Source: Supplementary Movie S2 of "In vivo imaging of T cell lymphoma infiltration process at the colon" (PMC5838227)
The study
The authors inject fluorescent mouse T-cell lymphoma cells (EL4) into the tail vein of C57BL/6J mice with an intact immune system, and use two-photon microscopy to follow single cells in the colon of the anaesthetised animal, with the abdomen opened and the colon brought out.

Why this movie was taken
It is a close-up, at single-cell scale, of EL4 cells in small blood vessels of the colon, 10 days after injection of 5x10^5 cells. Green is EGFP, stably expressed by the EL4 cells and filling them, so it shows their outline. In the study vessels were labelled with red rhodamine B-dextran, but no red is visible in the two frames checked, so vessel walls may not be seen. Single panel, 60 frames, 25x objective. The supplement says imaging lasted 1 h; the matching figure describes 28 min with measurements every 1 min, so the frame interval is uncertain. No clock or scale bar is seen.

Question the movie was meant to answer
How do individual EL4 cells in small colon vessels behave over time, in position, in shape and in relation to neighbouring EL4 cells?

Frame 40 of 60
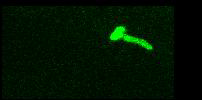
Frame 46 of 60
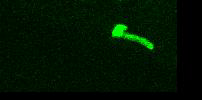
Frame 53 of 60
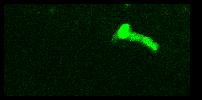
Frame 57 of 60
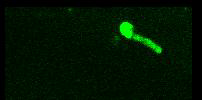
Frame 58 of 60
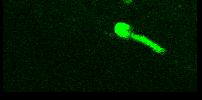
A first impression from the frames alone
A newly arriving EL4 cell stops at an already lodged EL4 cell and stays for about twenty frames while remaining active. Seen: the newcomer advances in uneven steps, stalls just short of the rod (36-39), meets it along a dim seam at frame 40 and stays there until frame 59, while extending and retracting several protrusions. The earlier second cell passed the same lodged cell without stopping. Known: arrested tumour cells can narrow a lumen, and lymphoid cells can adhere to each other or to endothelium. Inference: a lodged cell may trap later arrivals and seed a group, either as a plug or through adhesion. The continued shape change argues against an inert embolus.

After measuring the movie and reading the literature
Lymphoma cell pauses at a blocked vessel fork
In a mouse colon, one moving lymphoma cell stopped for 20 frames beside another lymphoma cell lodged at a vessel fork and then both moved off; the source paper already shows and interprets this event.

The event is real, and it is one event. A bright EL4 cell enters at frame 32, travels in uneven steps, stalls just short of a lodged rod-shaped cell in frames 36-39, and meets it at frame 40. The dark gap closes in one step and stays closed to frame 59 while the newcomer keeps changing shape.

The cause is untested: there is no blood-flow measurement, no depth series of this pair and no adhesion block. The one comparison available, stay times in Movie S1, does not favour trapping by a resident. Of four scored arrivals beside residents, three left after 1, 5 and 10 frames and one stayed about 20-28. Two scored arrivals at sites without a resident stayed 27 and at least 40 frames. These are few, the two lone arrivals were chosen because they stayed, and three of the four visitors did not visibly touch the residents. Four solitary cells were present for 57-59 of 59 frames, like the resident pair.

Two supports of the first reader's argument weaken. The earlier cell that passed without stopping ran above the newcomer's path and was about half as bright, so it is no control. The clear protrusion in frames 41-44 does not visibly reach the rod at its tip; later contact cannot be excluded. The paper says it touched.

A vessel fork explains most. Fig. 4A shows the vessels that the movie lacks: the newcomer sits on a junction, the rod lies in one branch, and the newcomer's exit is drawn along another. The resident was held there alone from the start. Against a single change of flow, the rod was already creeping in frames 54-58 before both cells shifted at 59. That a resident traps later arrivals and seeds a group is not supported by this event, since the pair separates; a temporary plug or adhesion remains possible.

The finding is not new. The paper reports this very event in text, Fig. 4 and the movie title, and its Discussion already offers clogging by different cells as one origin of nodules. Small corrections remain: the text's 27 min after clogging is about 17 min by the figure's own labels, and that clock skips relative to the frames. The nearest outside result I opened is that neutrophils arriving in pairs at capillary forks tend to take different branches (23 of 32 pairs); one event here cannot test that for lymphoma cells. The useful experiment compares stay times at forks with and without a resident, with flow measured and adhesion blocked.

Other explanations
1. Adhesion between the EL4 cells, or to endothelium there, about 20%. For: the seam stays closed for 20 frames while the newcomer reshapes; in S1 a cell arriving at frame 2 stays close to a resident until about frame 22-29. Against: the S2 pair separates; 3 of 4 S1 arrivals beside residents left within 10 frames (though those 3 stopped short, without visible contact); the clear protrusion does not visibly reach the rod. Untested.
2. The site alone: the newcomer would have stayed here with no resident, about 15%. For: 2 of 2 scored S1 arrivals at sites without a resident stayed 27 and at least 40 frames. Against: the timing at contact; those 2 were found because they stayed, and cells that crossed without stopping were not scored.
3. Overlap at different depths, about 5%. For: no z-stack of this pair. Against: the stall occurs at the contact, both cells are sharp, and Fig. 4A shows connected vessels.
4. Splicing or registration artefact: judged excluded for the stay. No duplicate frames; a green landmark stays at x of about 122-129 over frames 1-58 while the field edge shifts. It is visible in few frames after 30 and reads 119.5 at frame 60, so slow movement of the rod in late frames is less certain.

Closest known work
PMC5838227 (opened; source paper, nearest): the same event, the same clogging reading and the same nodule suggestion. Left over: only that stay times at sites with and without a resident are not compared there, and the small timing and protrusion corrections.
PMC7220926 (opened): of neutrophil pairs arriving at capillary forks, 23 of 32 in vivo took different branches, because the first raises resistance and alters the gradient. Same: one branch occupied, the follower exits by the other. Differs: chemotaxing neutrophils; a long pause is not the main result.
PMC13197843 (opened): breast-cancer clusters come apart at microfluidic forks; in vitro.
PMC8358026 (abstract only): ICAM1-dependent tumour-cell clustering in lung metastasis; precedent for adhesion.
PMC8636484 (abstract only): modelled arrest at forks of large vessels.

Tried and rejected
Earlier passing cell as a no-stop control: rejected, different path or depth. Newcomer pushing the rod forward: the rod tip goes from about x=151 (frames 36-39) to 161 (56-58), but it already went from 144 to 149 over frames 1-31 and tracks the field edge, so no onset is claimed. My first statement that S1 arrivals do not stay beside residents was too strong: the cell at (267,61) did. 'All in one step' for the departure was also too strong. S1 occupancy: an empty control site gave 0 of 59 frames and known lodged cells 57-59, but its windows mix neighbours at two moving sites, so stays there were read by eye from the strips; automatic linking also merges or breaks tracks.

